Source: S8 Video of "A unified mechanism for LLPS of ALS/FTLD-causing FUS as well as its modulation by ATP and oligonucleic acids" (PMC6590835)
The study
The authors purify tag-free recombinant FUS and separate pieces of it, and use NMR and differential interference contrast (DIC) microscopy to ask which parts undergo liquid-liquid phase separation and what ATP, RNA and single-stranded DNA do to it.

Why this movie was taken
It belongs to a series in which the C-terminal domain (CTD, residues 371–526: two Arg/Gly-rich disordered regions flanking a zinc finger) is mixed with nucleic acids at different ratios. Here the zinc finger is folded (zinc added) and the additive is a 12-base RNA (UAGUUUGGUGAU) at a protein:RNA molar ratio of 1:2. There are no cells. The protein is at 20 µM in 5 mM sodium phosphate, pH 6.0, with 1 mM MgCl2, at 25 °C. Single panel, unlabelled DIC; grey levels reflect optical contrast, not a fluorescent marker. The black side bars are not part of the sample. Frame interval, duration and scale are not given.

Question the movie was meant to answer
Does this protein–RNA mixture contain droplets, and if so, how many, how large, and how do they behave?

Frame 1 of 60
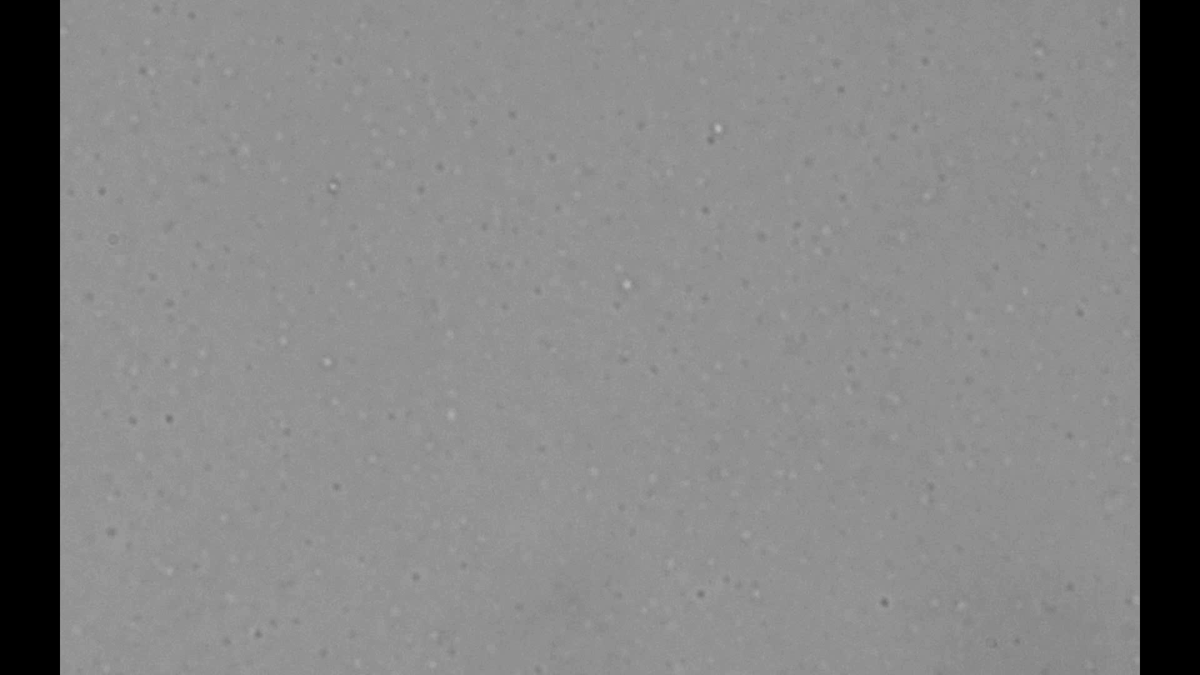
The mixture has already demixed, at least in part: many tiny condensed bodies, most likely droplets rich in FUS CTD and RNA, are suspended in a dilute solution of the same molecules. The CTD carries two flexible Arg/Gly-rich regions around a folded zinc finger. In FUS, nucleic acids engage Arg and Lys through phosphates and bases, and the zinc finger has been solved bound to UGGUG, a sequence within this 12-mer (PMC11346406). An RNA that contacts several CTDs can crosslink them into a liquid network. The CTD alone is reported not to phase separate; RNA first induces droplets and then, at higher amounts, dissolves them (PMC11346406, PMC11048592). RNA is therefore the probable cause of these bodies, and the 1:2 ratio tests where on that rise-and-fall curve this mixture sits.

Here the bodies are numerous but small, separate and scattered throughout the field, with no large spheres or connected network. Similar spots look darker or brighter than the medium, probably because they float at different focal heights, so this need not mean two kinds of particle. The small size could reflect early growth, slow fusion or partial dissolution by RNA. One frame cannot separate these, nor prove the bodies are liquid; their motion and any merging will be the test.

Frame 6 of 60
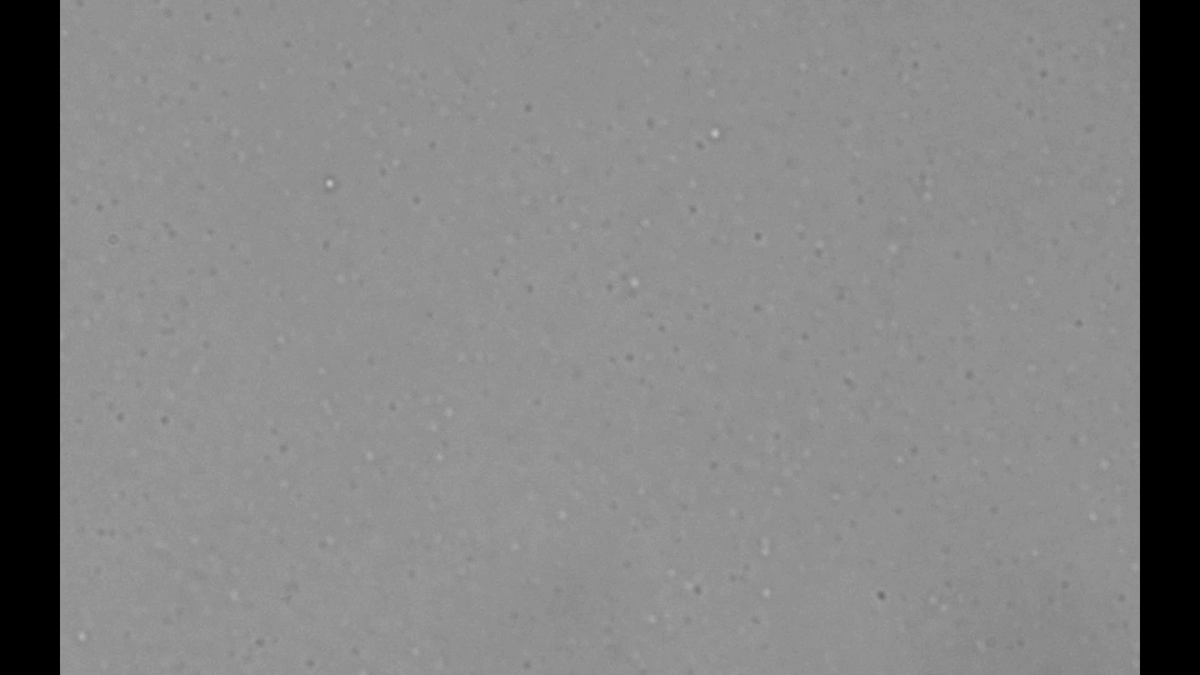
The condensed bodies are free in solution and jostled by thermal motion, and over this interval they neither fuse nor visibly grow. Most of the faint ones are rearranged, while several of the more conspicuous ones move only slightly and in different directions, which fits Brownian diffusion better than bulk flow. One conspicuous body changes from a dark ring to a bright spot without much sideways movement, probably by drifting through the focal plane; this supports the earlier view that dark and bright spots are one population at different depths.

A neighbouring dark and bright pair shifts orientation and ends slightly farther apart, so the two are not firmly joined, though they may never have touched because they probably lie at different heights. Number and size look broadly unchanged, giving no sign of rapid coarsening or of dissolution by the RNA. Excess RNA could give the bodies like charges that resist merging, but that is a guess. Diffusion alone does not show they are liquid.

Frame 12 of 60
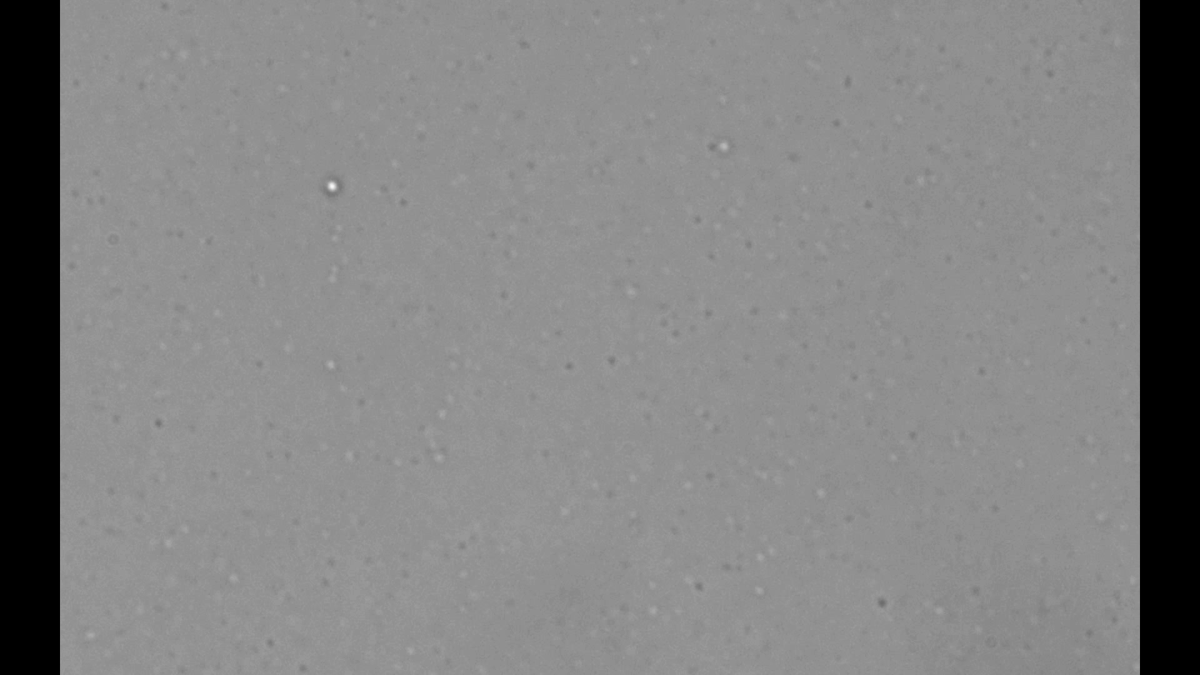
The condensed bodies keep diffusing as separate particles, and the mixture neither coarsens nor clears. The faint ones are reshuffled again at similar density and size. The most conspicuous body brightens steadily and gains a wider dark halo while barely moving sideways. With no visible merger to feed it, it is probably drifting further through focus, though slow growth cannot be excluded.

The dark and bright pair has moved closer, from a gap of about three body widths to about two, and stays side by side over three successive images while shifting together. They may be loosely associated, or only passing at slightly different heights. They do not round up into one body. If they touch, fusion is slow or resisted, perhaps by a charged RNA-rich surface, but this is a guess.

Two small faint rings hold exactly the same positions while everything around them moves. Identical rings lie at the same places in companion movies of other samples, so they belong to the optics and are not condensed bodies. Liquidity remains undemonstrated.

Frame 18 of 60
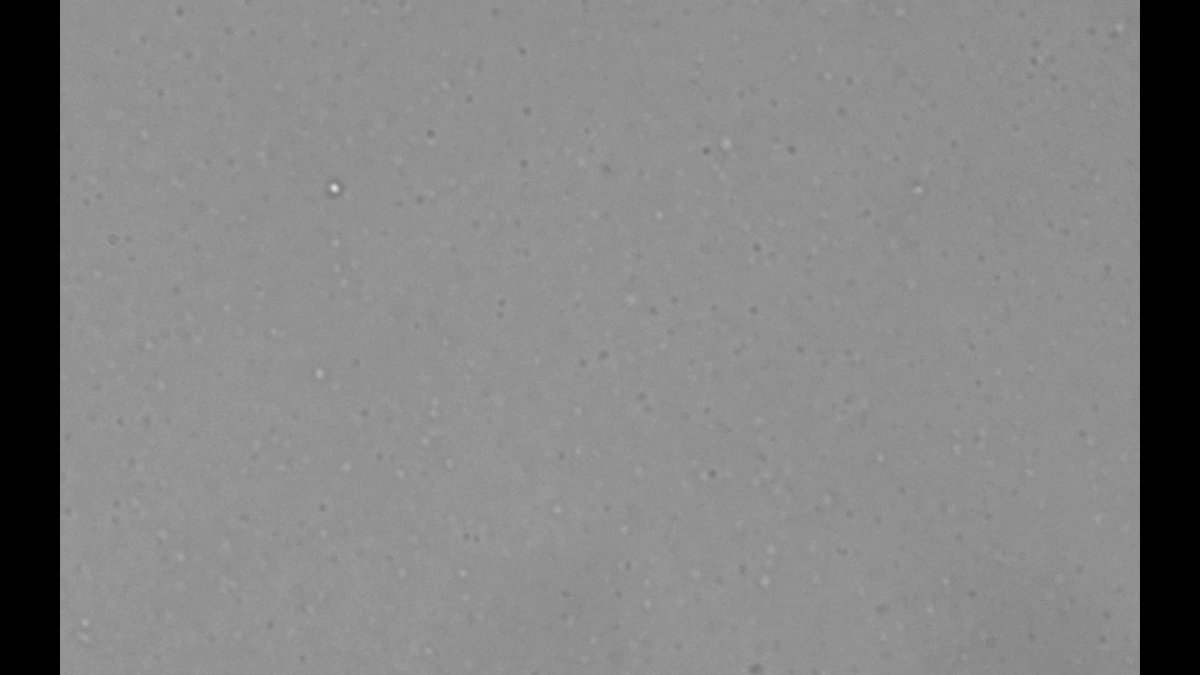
The condensed bodies remain a stable-looking suspension of separate particles, with no merger or overall change in number or size. The gap between the dark and bright pair roughly doubles, which only restores the spacing they had around frame 6. Each of the two moves by about one body width from one image to the next, so two bodies diffusing independently could drift together and apart this much by chance. Their spell side by side therefore needs no attachment, although a loose one is not excluded, and it says little about whether touching bodies resist fusion.

The most conspicuous body dims and its halo shrinks, with a partial recovery at the end, while it stays almost in place. Because its earlier brightening reverses, movement through focus is more likely than growth. Another dark body low in the field fades without shifting far, probably also leaving focus, though dissolution of that one cannot be ruled out.

Near the centre, two dark bodies lie within a few body widths of each other but remain distinct, offering a possible encounter to follow. The absence of coarsening may simply reflect rare collisions between small, dilute bodies; a repulsive RNA-rich surface is not required.

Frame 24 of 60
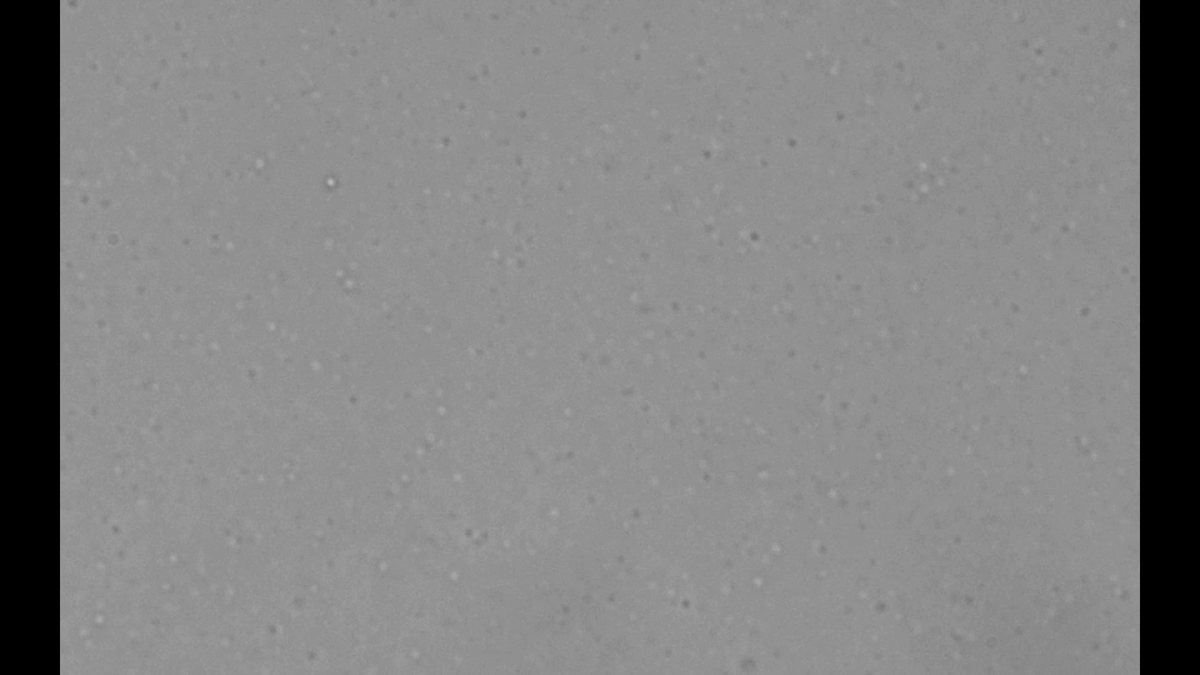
The suspension stays dispersed: the condensed bodies keep diffusing one by one, with no visible merger and no net change in number or size. The most conspicuous body moves little and ends dimmer, its halo shrinking further. The bright member of the early pair blurs into a broad pale patch while its dark partner stays sharp beside it. The dark body low in the field, which had nearly vanished, becomes distinct again in almost the same place, so it had left focus and not dissolved. A loose group of bright ones also appears at upper right, its members separate. This two-way exchange fits bodies entering and leaving focus better than general dissolution by RNA.

The dark bodies near the centre remain distinct, so the possible encounter noted earlier gives no evidence of fusion.

Mobility differs modestly. Faint bodies typically move about one body width between successive images and change contrast, so most soon cannot be matched; the most conspicuous one moves roughly two-thirds as far. A larger body diffuses more slowly, and nearby glass also hinders motion, so either could explain this. Slow motion need not mean a stiffer material, and liquidity remains untested.

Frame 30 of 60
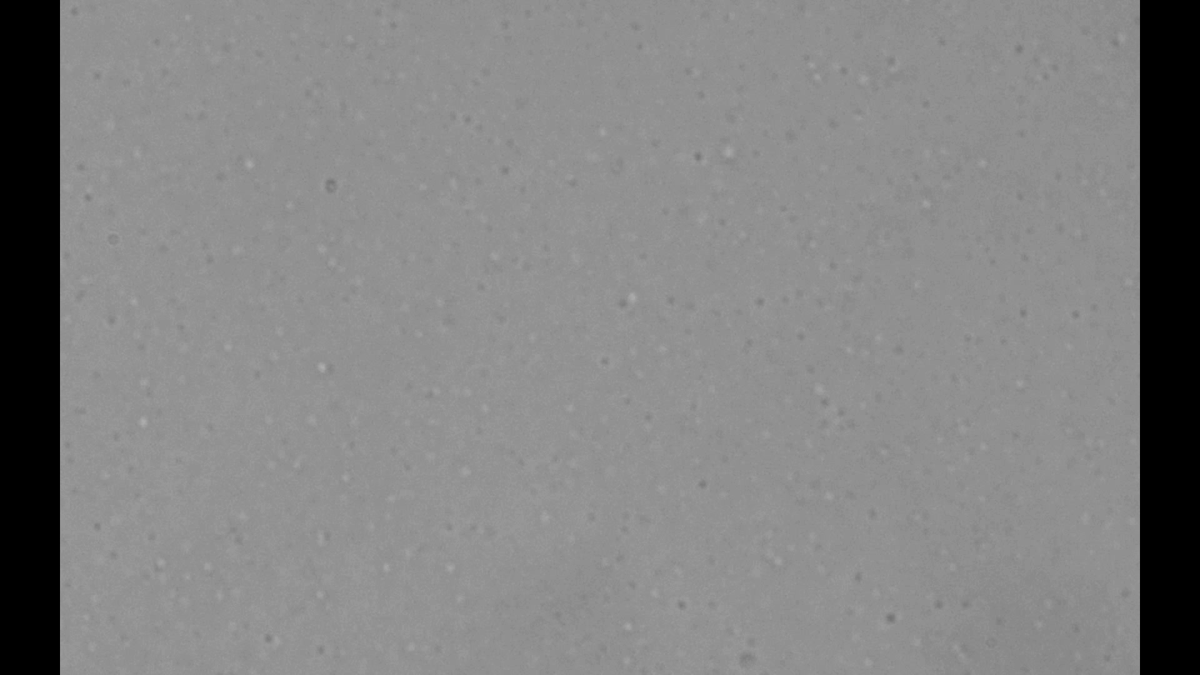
The condensed bodies remain a dispersed, thermally jostled suspension that neither coarsens nor clears. The most conspicuous body completes a reversal: its bright centre gives way to a dark ring, much as it looked at the start, while it barely moves sideways. A body that returns to its old appearance has neither grown nor dissolved lastingly, so it is probably wandering up and down through focus. Over the same interval the blurred bright member of the early pair does the opposite, gathering again into a bright body beside its still dark partner, which argues against a simple refocusing of the whole sample. The two now lie farther apart than before.

The loose bright group at upper right has scattered, so its members were neighbours by chance and not a bound cluster. Near the centre, a bright body comes close to a dark one, yet they stay distinct, and a dark neighbour later lies on its opposite side, either the same body moving round or a different one. Again no fusion follows, but overlap at different heights could look the same, so this neither supports nor rules out a liquid interior.

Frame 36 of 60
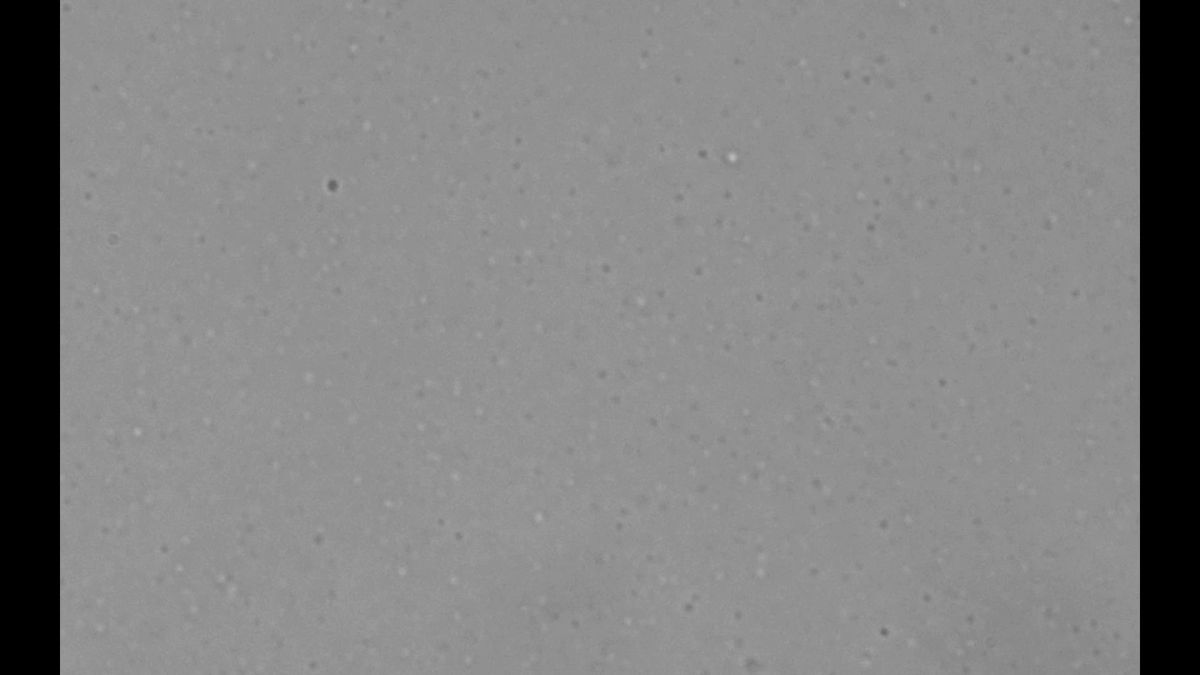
The condensed bodies stay dispersed and diffusing, with no visible fusion and no net change in number or size. The most conspicuous body, which had returned to a dark ring, fills in to a compact dark spot and then softens slightly, while hardly moving sideways. Bright, ring-like and dark states in one body fit continued wandering through focus and strengthen the single-population reading. Above the centre, the bright member of the early pair keeps sharpening as a bright body left of centre fades, so a uniform change in the suspension is unlikely.

The close central pair gives no fusion: the dark body moves slightly away from its bright neighbour and both become fainter. The sharpening bright body and its long-standing dark partner widen their gap and then return to it, never touching visibly. Independent diffusion is enough to explain this, so it need not mean binding. With no clear contact, the interval tests neither RNA-driven repulsion nor liquidity. It does show that small bodies persist at this RNA ratio.

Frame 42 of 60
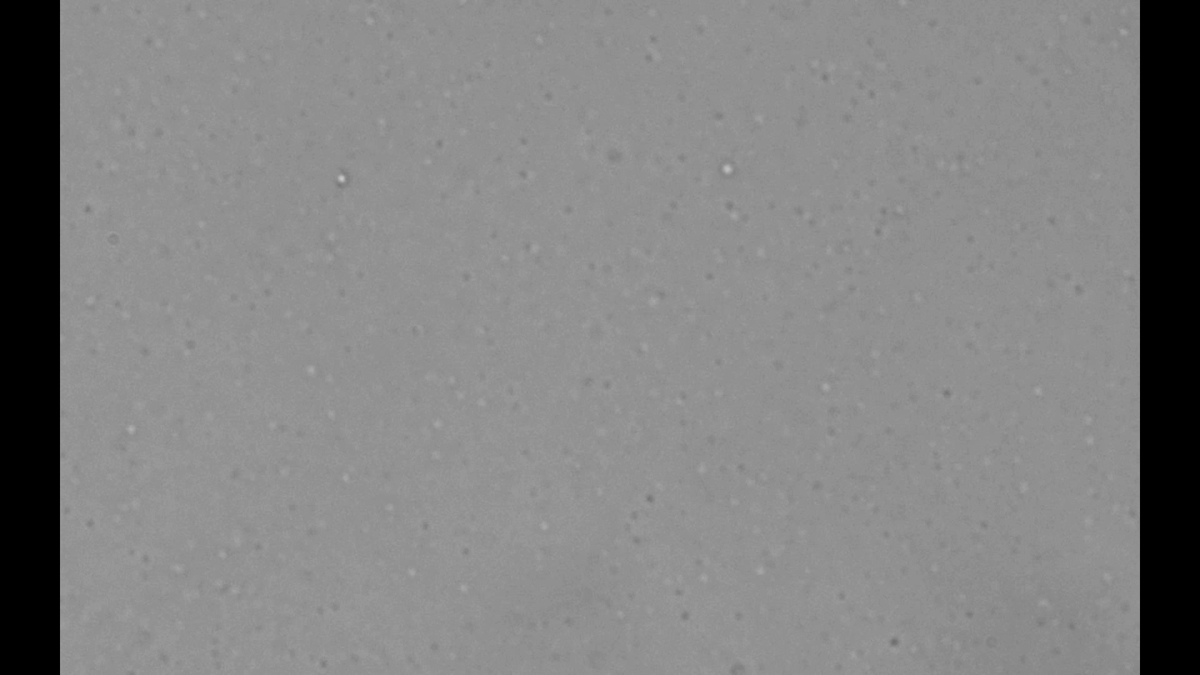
The condensed bodies persist as a dispersed suspension, again with no visible fusion and no net change in number or size. The most conspicuous body gives the clearest warning against reading contrast as mass: its dark spot softens, thins to a faint ring that almost disappears, then returns as a sharp bright spot with a dark halo, after only a small sideways shift. Dissolving and re-forming at the same place that quickly is unlikely, so vertical wandering through focus remains the better explanation, and other bodies that fade need not have dissolved in excess RNA.

The bright body above the centre loses its dark neighbour, which fades and can no longer be matched beside it. The bright body does not enlarge, so there is no sign that it absorbed the neighbour, and lasting attachment now looks unlikely. Just below it, a dark and a bright body have come close together but are still distinct, possibly at different heights. Liquidity is still untested.

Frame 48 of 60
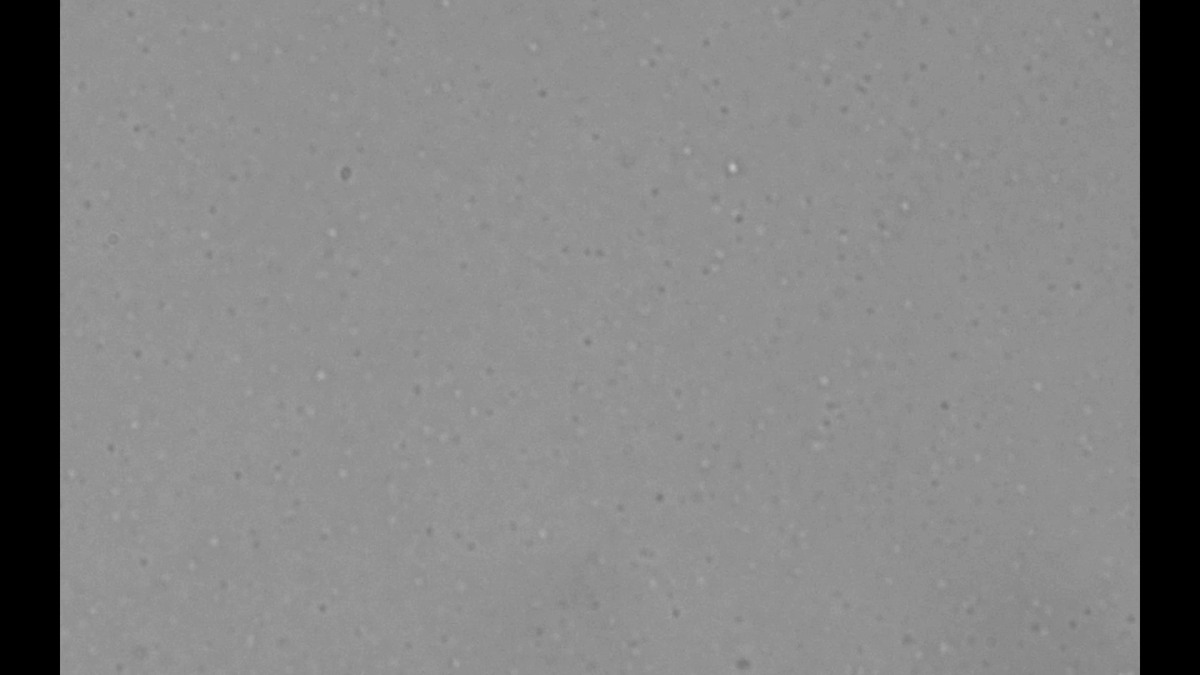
The condensed bodies stay dispersed, with no visible fusion and no net change in number or size, so the suspension persists without detectable coarsening or clearing at this RNA ratio. The most conspicuous body reverses again: its bright core shrinks and gives way to a dark ring while it shifts only slightly. The bright body above the centre stays bright throughout, so the two are probably moving through focus independently rather than reporting a change in the whole mixture.

A bright body at the centre begins almost beside a dark one, then moves away and fades while the dark one remains. If they touched, they did not bind lastingly; they may only have passed at different heights. The dark and bright pair below the upper bright body also loses its arrangement. A dark spot remains there, but it is no larger, so nothing indicates a merger. Without a confirmed contact, these partings cannot distinguish RNA-driven repulsion from chance passing, and liquidity remains untested.

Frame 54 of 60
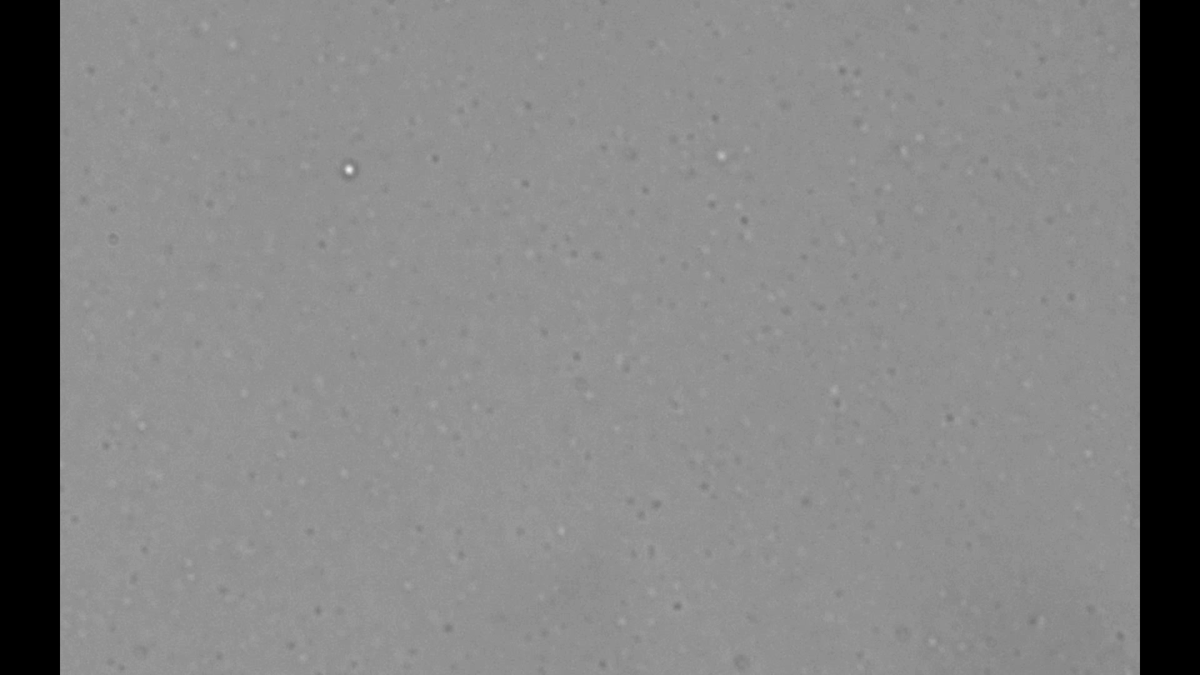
The condensed bodies remain a dispersed, diffusing suspension, with no visible fusion, coarsening or clearing. The most conspicuous body reverses once more: its dark ring almost vanishes, then a bright core with a dark halo returns, after only a slight sideways shift. Brownian steps should be similar in all directions, but a small vertical step can probably invert the contrast of so small a body, so focus wandering still suffices. The central bright body that had just faded reappears nearby and then blurs again, the bright body above the centre dims slightly, and two dark bodies near the lower edge spread into wider rings with paler centres, almost in place. These differing changes again point to individual movement, not a mixture-wide response to RNA.

Right of centre, a bright body and the dark one below it draw together, roughly halving their gap, while a second dark neighbour is lost from view. The pair is still distinct, and earlier approaches came to nothing, so this is only a possible encounter. Liquidity remains untested.

